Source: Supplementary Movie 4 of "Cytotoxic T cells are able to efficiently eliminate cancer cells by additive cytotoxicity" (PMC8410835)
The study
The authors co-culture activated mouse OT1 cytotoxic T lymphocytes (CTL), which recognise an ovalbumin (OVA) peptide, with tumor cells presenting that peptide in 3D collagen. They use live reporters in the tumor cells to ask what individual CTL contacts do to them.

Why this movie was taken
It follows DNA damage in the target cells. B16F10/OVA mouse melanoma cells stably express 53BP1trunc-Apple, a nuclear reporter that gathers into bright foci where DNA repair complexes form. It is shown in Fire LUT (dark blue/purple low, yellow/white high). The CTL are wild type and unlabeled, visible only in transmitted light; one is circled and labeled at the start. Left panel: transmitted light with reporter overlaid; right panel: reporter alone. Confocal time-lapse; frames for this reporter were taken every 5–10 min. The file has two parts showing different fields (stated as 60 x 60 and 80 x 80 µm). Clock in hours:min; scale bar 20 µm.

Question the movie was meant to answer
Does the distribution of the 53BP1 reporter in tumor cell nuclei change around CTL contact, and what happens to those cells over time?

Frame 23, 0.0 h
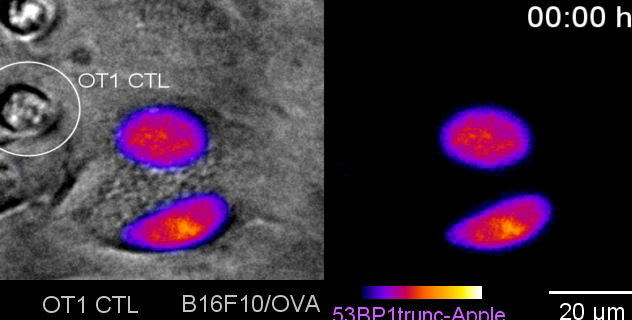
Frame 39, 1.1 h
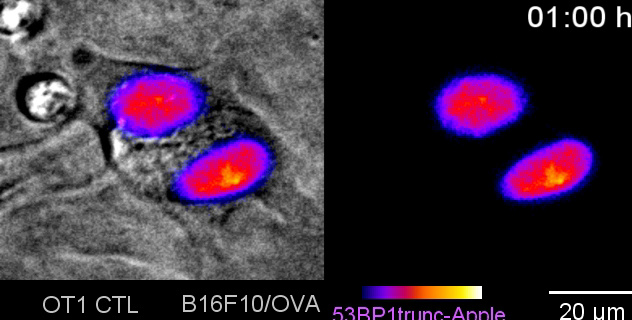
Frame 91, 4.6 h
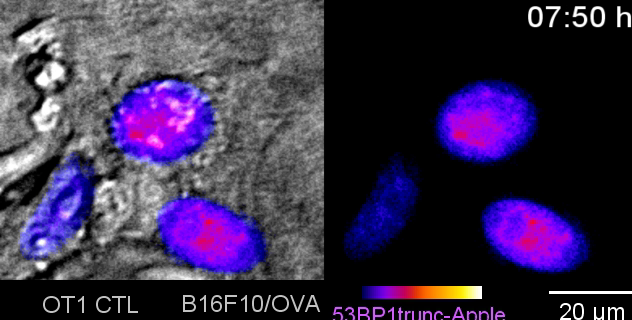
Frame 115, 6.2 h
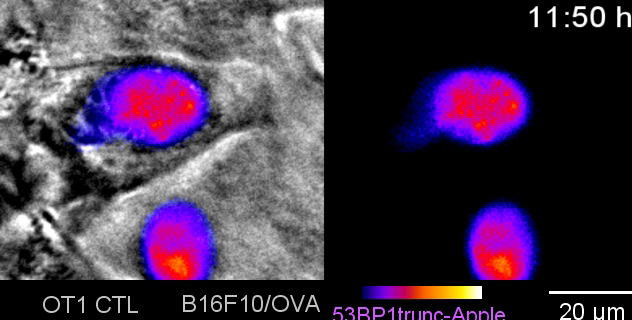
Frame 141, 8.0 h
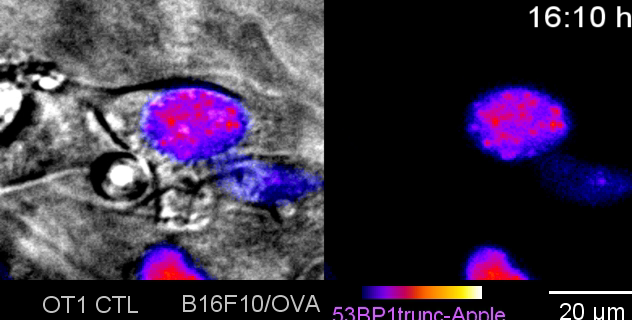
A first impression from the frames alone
Both melanoma cells that form many foci lose nuclear reporter over time, while neighbours in the same field hold or gain signal. Seen: the oval nucleus falls from a moderately strong signal at 00:00-01:00 to among its weakest at 31:00-35:30, although it stays full-sized and has cleared its foci. The lower nucleus is then at its brightest. In the second field, cell 2 starts similar to cell 1, but its nucleoplasm is nearly empty by 26:00-30:00 and dim again at 38:20, while cell 1 stays clearly brighter. Opposite trends in one field argue against bleaching or display scaling alone. Inference: attacked or damaged cells may shut down transcription or translation, degrade the reporter, or leak it through transient nuclear-envelope damage. If so, the survivor keeps a lasting mark of attack after its foci resolve. Nuclear flattening or axial drift could also explain it, and the oval signal fluctuates on the way (it brightens at 11:50).

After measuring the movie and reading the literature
Nuclear dimming is inconsistent among T-cell-attacked nuclei
In one movie, two of three tumor nuclei that form DNA-repair spots under T-cell attack end dimmer and one does not, and because the pictures are single-plane and rescaled for display the cause of the dimming cannot be determined.

The decisive tests are missing: raw stacks, total reporter per nucleus, a second nuclear protein, and uncontacted or perforin-deficient cells filmed with this reporter. What follows is therefore a statement about a few nuclei in one processed movie, not about cause.

The first reader saw two nuclei with many repair foci grow dim while neighbours held or gained, and proposed a lasting mark of attack. Part of this is there. Two of three focus-forming nuclei end lower. The oval loses about 41% of its area-times-mean after 22 h, and cell 2 stands 37% below its pre-foci level even after a partial rebound. The oval's edge does not blur, so gross defocus is not the reason. These results go against a purely technical reading.

The third focus-forming nucleus breaks the rule. Cell 1 was taken as a bright neighbour, yet the movie marks foci in it at 22:50. By layout it also appears to be the boxed recovery example in Fig. 2a panel 3. Its signal is 75.5 just before foci and 75.6 after, though about 20% below its peak. So of two nuclei that clear their foci and live, one is dimmer and one is not.

The timing also fits poorly. The oval first drops before its first marked focus, together with the lower nucleus, stays level through the foci phase, and falls as foci wane. In cell 2, nucleoplasm empties at 16-25 h while bright pixels take up to about 44% of a roughly constant sum, which looks like redistribution. Its later near-disappearance and rebound each take about an hour. Axial movement is my inference there; it is untested.

The comparators are weak. The lower nucleus has almost no trend and is often cropped. 'Top' falls 35% in its core but 13% by disc sum. Display movies were histogram-normalised and adjusted for contrast and gamma, and nuclei flicker together.

The nearest known effect is loss of diffuse 53BP1 outside foci after irradiation. It could contribute, but cell 2's conserved sum and cell 1's stability do not favour it. In the paper's own plots a leaking nuclear reporter recovers.

In this movie, dimming is seen but is not a consistent companion of foci. The oval's late fall stays unexplained, and a lasting mark of attack is unproven rather than excluded.

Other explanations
1. Damage-driven degradation of diffuse 53BP1, known after irradiation (PMC4206297, opened). For: nucleoplasm empties around foci in cell 2; two of three nuclei end lower. Against: cell 2's 2-D sum is roughly kept while foci are strongest; cell 1 shows no net loss; the oval falls mostly as foci wane. The reporter is truncated. About 12%.

2. Transcription or translation shutdown after attack. For: slow late fall of the oval; granzyme B cleaves eIF4G3 (PMC3240606, abstract only). Against: oval roughly stable for about 17 h of the record including the foci phase; cell 1 unchanged; cell 2 doubles within an hour. About 6%.

3. Leak through ruptured nuclear envelope. For: the paper shows NLS-GFP leakage. Against: nuclear GFP recovers in Fig. 2a panel 2 and Supp. Fig. 3f; no cytoplasmic haze noted in frames viewed, though that was not measured. About 4%.

4. Attack-independent drift in expression, cell cycle or shape. For: cell 1 more than doubles in the first hours (27.9 to 61.8). Against: no uncontacted control shows a 40% fall. About 18%.

5. Simple bleaching. Against: lower and cell 1 do not end below their starts. Bleaching masked by normalisation cannot be excluded.

6. Gross defocus of the oval: came out against (edge width unchanged).

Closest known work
Nearest opened: PMC4206297. After irradiation, diffuse nuclear 53BP1 is degraded except at damage sites, dependent on proteasome and RNF8/RNF168. Same: nucleoplasm dims around foci. Differs: irradiation, HeLa/RPE/MCF10A cells, endogenous protein, fixed cells and blots, no T cells. Left as new: only whether surviving a T-cell attack lowers the truncated reporter, which this movie does not establish.
PMC8410835 (opened): source; foci but not total reporter.
PMC4434991 (opened in passages): 53BP1trunc-Apple foci reporter; passages returned do not describe intensity loss.
PMC3240606 (abstract only): granzyme B cleaves eIF4G3.
PMC11956947 (abstract only): cancer cells persisting through CTL attack; different readout.

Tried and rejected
Defocus as the reason for the oval's late fall: tested by edge width with a blur control, not supported. My earlier claim that 'top' loses a third: true of its core mean but only 13% by disc sum, so weakened. Watershed failed on cell 2 at frames 543-569, so a fixed disc was used. The foci counter undercounts cell 1 and picks up clock digits on 'top'. Crop intensity percentiles vary, so exact histogram matching of the visible crop is unlikely, but matching on the uncropped field cannot be checked. 'botL' track slipped and was discarded. Searches on 53BP1 loss after CTL attack, nuclear rupture and reporter variation gave no direct match.

